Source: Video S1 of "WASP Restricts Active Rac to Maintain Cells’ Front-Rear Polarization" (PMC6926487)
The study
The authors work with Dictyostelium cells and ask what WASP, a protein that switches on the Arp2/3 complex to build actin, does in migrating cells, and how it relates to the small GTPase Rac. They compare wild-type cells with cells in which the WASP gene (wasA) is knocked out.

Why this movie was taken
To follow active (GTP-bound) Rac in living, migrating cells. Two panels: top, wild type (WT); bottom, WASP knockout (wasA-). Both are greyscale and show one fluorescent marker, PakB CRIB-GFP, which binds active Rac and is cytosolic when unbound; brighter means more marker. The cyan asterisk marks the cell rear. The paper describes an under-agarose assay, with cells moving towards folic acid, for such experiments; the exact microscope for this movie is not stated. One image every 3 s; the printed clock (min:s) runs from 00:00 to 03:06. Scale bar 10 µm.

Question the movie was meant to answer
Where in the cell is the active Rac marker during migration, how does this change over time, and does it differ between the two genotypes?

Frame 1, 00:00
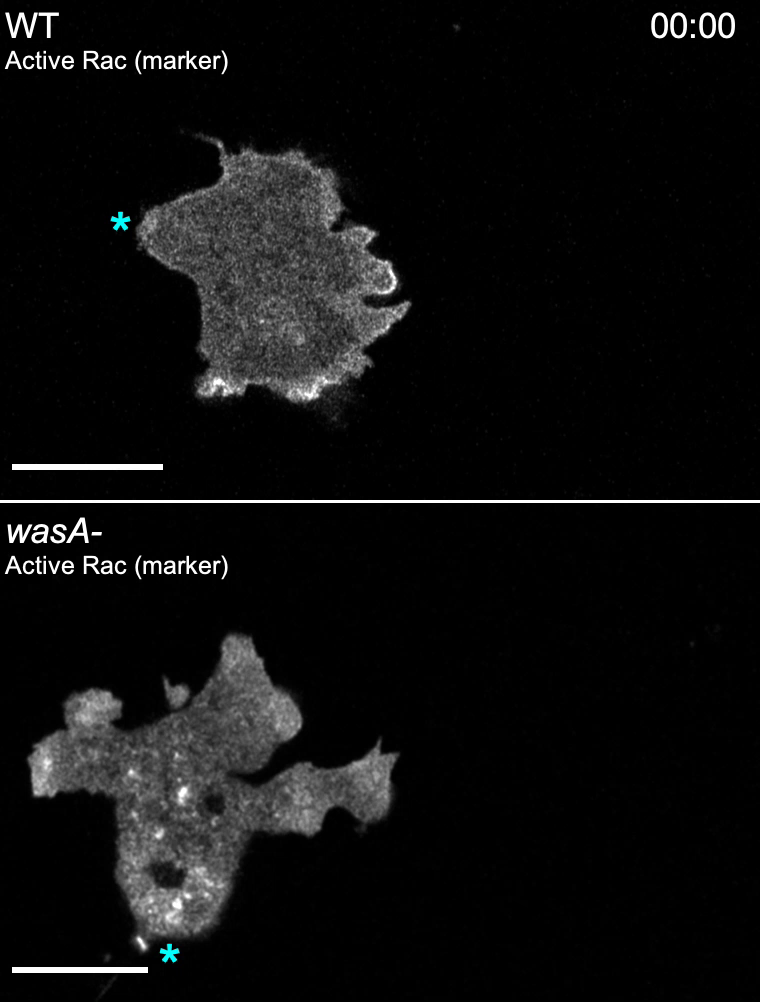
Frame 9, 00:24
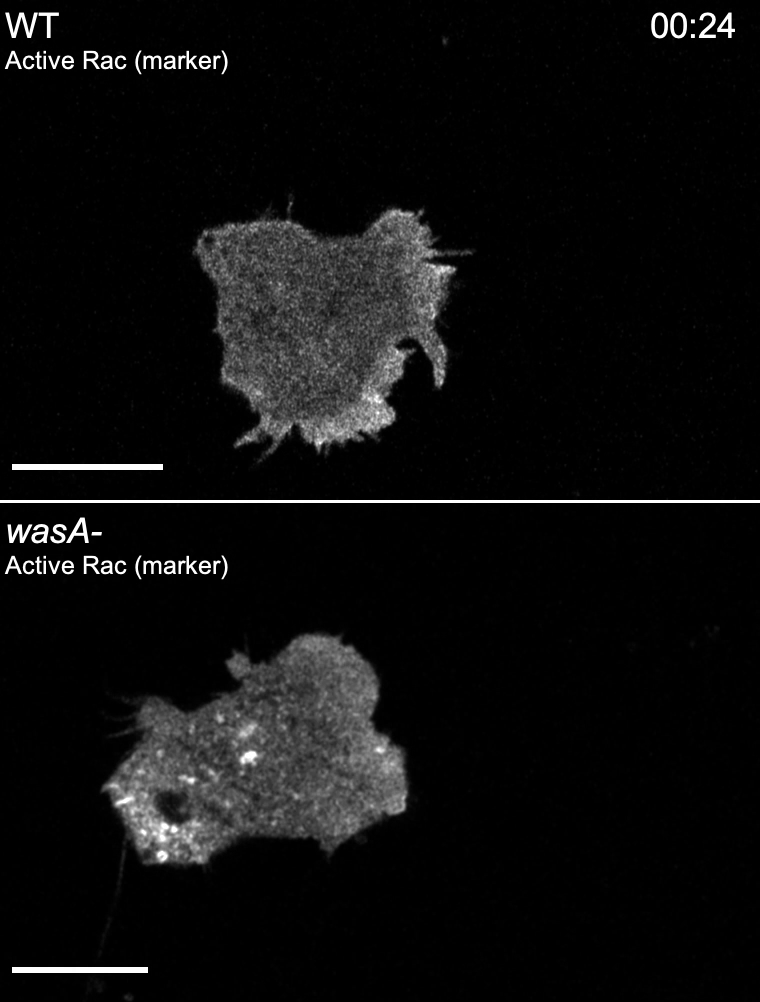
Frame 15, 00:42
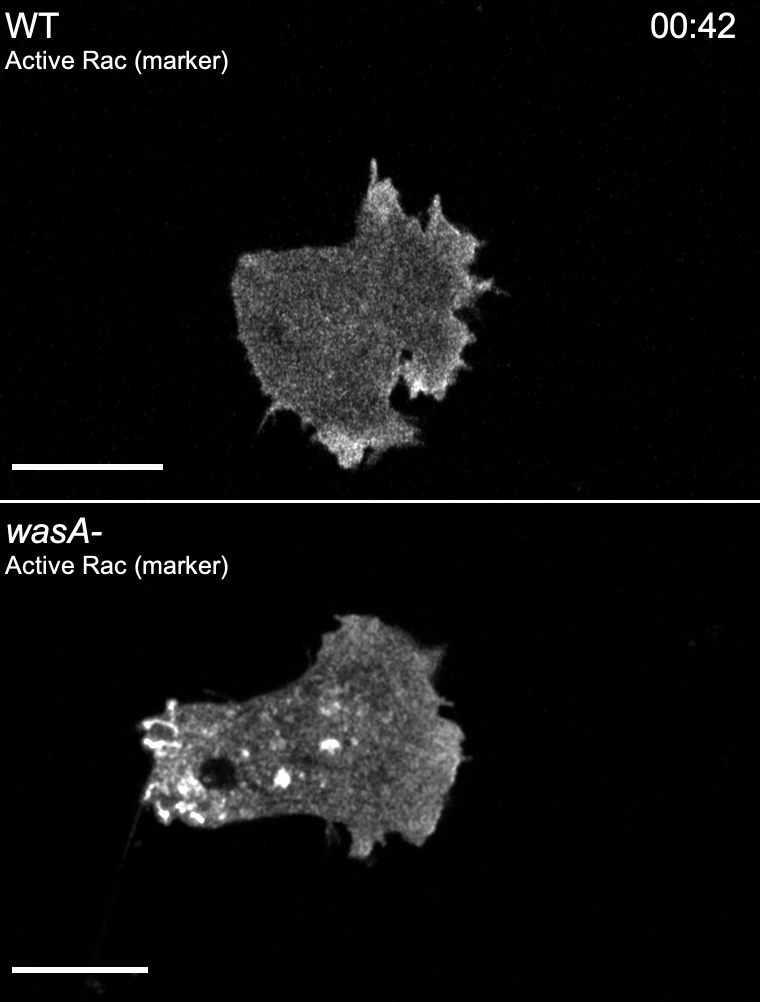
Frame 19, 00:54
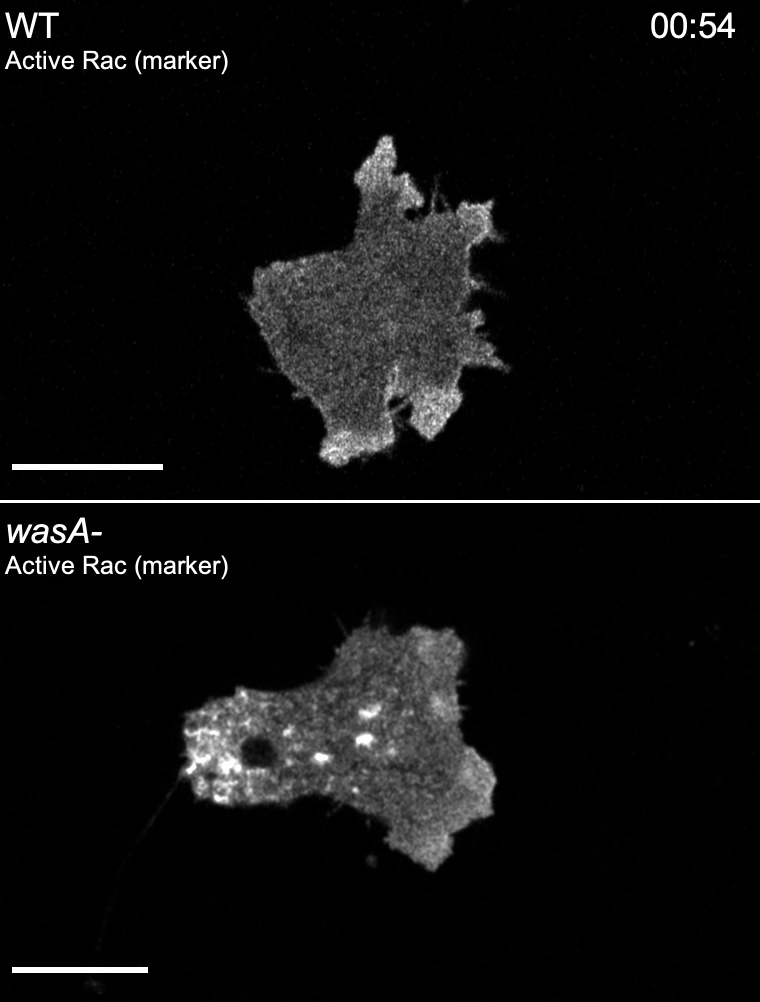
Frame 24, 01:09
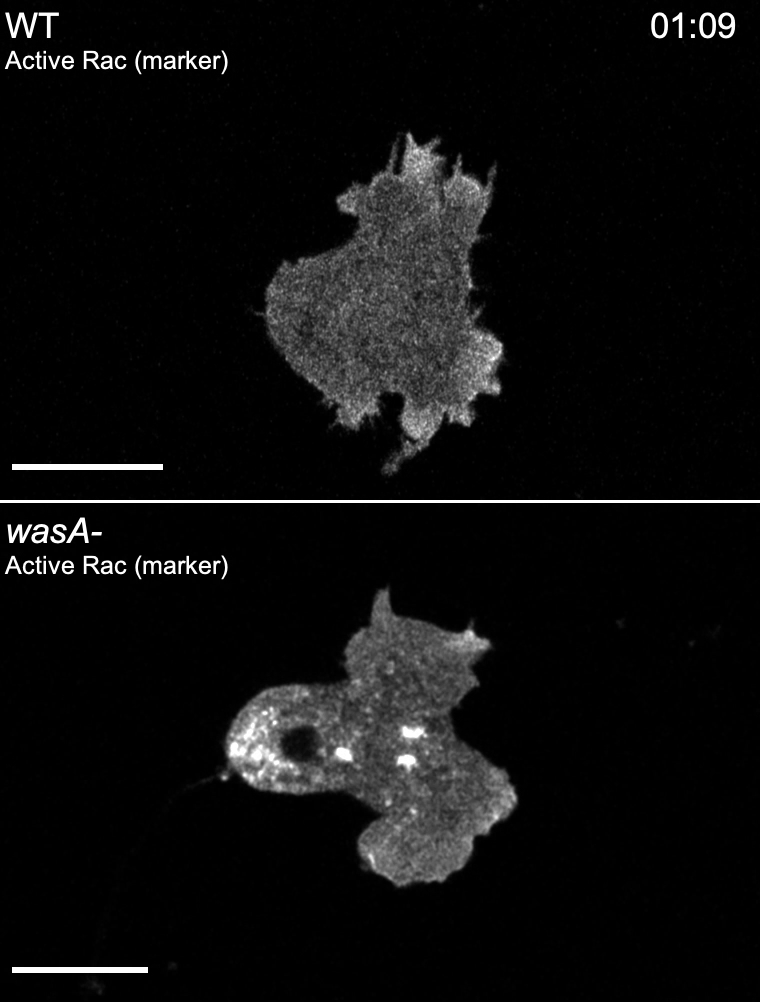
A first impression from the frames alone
Mid-body clusters repeatedly lie beside vacuoles and change when a vacuole opens or vanishes. Frames: at the start a bright cluster lies beside a small vacuole that is lost by about 00:15. Around 01:18-01:24 a cluster dims and a new vacuole opens next to it; the cluster is bright again by 01:30. Clusters fade by about 02:00, the vacuole vanishes at 02:03, and two patches brighten around its site by 02:06 and persist. Known: Dictyostelium contractile vacuoles fill, discharge and collapse into a tubular membrane network. Inference: some clusters may be collapsed contractile-vacuole membrane that carries active Rac without WASP. The timing is not uniform: the first cluster was already bright before its vacuole was lost, and the one in front of the large rear vacuole fades after that vacuole shrinks.

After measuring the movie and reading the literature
Rac-marker patches look nuclear, not vacuole-linked
In one cell lacking WASP, bright mid-body patches of Rac marker that seemed to respond to vacuoles instead keep a fixed distance from each other, and in one other cell of the study a similar pair lies within what looks like the nucleus, so a vacuole link is not supported, though no nuclear label proves the alternative.

What cannot be tested comes first: the cell in question has no label for nucleus, nucleolus or contractile vacuole, so the identity of its patches is inferred.

A cell that lacks WASP carries, besides its bright rear, two or three compact mid-body patches of Rac marker. The first reader saw them change as small vacuoles opened or vanished and suggested collapsed contractile vacuole. The raw events are real. A vacuole beside a bright patch disappears by frame 6; one patch dims at frames 26-29 as a new vacuole appears; both fade by frames 41-42 as that vacuole goes and return at frames 43-45. The return, one frame after the loss, favours the reader. The rest does not: three events give three different responses, one patch began to fade about 12 s before the loss, and the vacuole drifted from about 2 to 3-4.3 um from the patches while these kept 2.31 +/- 0.20 um from each other (39 frames in which both were found). Interior contrast dipped at the same time as the cell spread, so a change in optical section may contribute.

Two patches at fixed spacing suggest one body. The other Rac-marker movie offers a test, in one cell. There a similar pair, 2.67 +/- 0.22 um apart in 20 frames, was used for alignment; the other channel then showed a disc about 3.5 um wide with the patches at its opposite inner sides. GFP-WASPdeltaCRIB was 0.57-0.72 of the surround in all 20 frames, the Rac marker undiminished; random interior positions matched this in 3.4% of 6,000 cases. A fluid vacuole is dark in both colours. This looks like a nucleus, and Dictyostelium nucleoli are patches on the inner nuclear envelope (PMC6406644).

Evidence against counts too. Clear pairs occur in 2 of 5 movie cells; the WT, rescue and CRIB cells lack them, and most cells in Figure 6D show none, while a few show single or multiple spots. Constitutive nucleolar labelling would be commoner. The third cluster, 3.9-7.4 um from the pair, is unexplained. I put nuclear at about 65% and nucleolar at 45%; Golgi, endosome or aggregate remains open.

The paper shows the patches in Figures 1D and 5C but does not mention them; its plots concern front, rear and membrane. The practical point is modest: mid-body CRIB signal should not be counted as membrane Rac activity without a nuclear label and a Rac-binding-dead control.

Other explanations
1. Collapsed contractile-vacuole membrane carrying active Rac (first reader). For: three coincidences; return one frame after vacuole loss. Against: A fades 12 s before, three different responses, vacuole drifts from the pair while pair spacing holds, nuclear site in mmc4. No vacuole marker, so untested directly. About 10% for A/B; about 25% for C.
2. Golgi, endosome or aggregate beside, above or below the nucleus. For: compact, F-actin-poor; single bright spots in a few Fig 6D cells; C moves on its own. Against: opposed pair inside the nuclear outline at constant spacing in mmc4. No z-stack to exclude it. About 20%.
3. Endocytic structures as at the rear. Against: those are F-actin-rich in Fig 1D, the pair is not. About 5%.
4. Focus or flattening as the cause of the f38-43 fade (compatible with the best explanation and with 2). For: interior contrast dips and recovers. Against: edge sharpness does not recover, B at f26-29 dims alone. About 50%.

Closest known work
Nearest, opened: PMC6406644 (passages), Dictyostelium nucleoli as two to four patches on the inner nuclear envelope; same geometry, no Rac marker. PMC6926487 (opened): source, Rac marker at the rear of wasA- cells, says nothing of mid-body patches. PMC5012570 (passages): contractile vacuole as bladders and tubules, 2-4 um before discharge; no Rac. Abstract listing only, not opened: PMC7262877, PMC6304742, PMC7416115. Left as new: only that in 2 of 5 movie cells the PakB CRIB marker forms a mid-body pair, in one of them within a nucleus-like disc; this is a marker caveat. Five searches found no report of it, a limited search.

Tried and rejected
Aligning cluster intensity to discharge events: small dark detections (0.3-0.6 um2) are mostly noise, leaving three events, too few for statistics. A dark disc in the main movie's aligned average: none. Automatic nucleus picking in mmc4 was unreliable in frames 1-6, so the test was redone by aligning on red patches, with a random-position control. Searches for Rac on Dictyostelium contractile vacuoles returned nothing relevant.

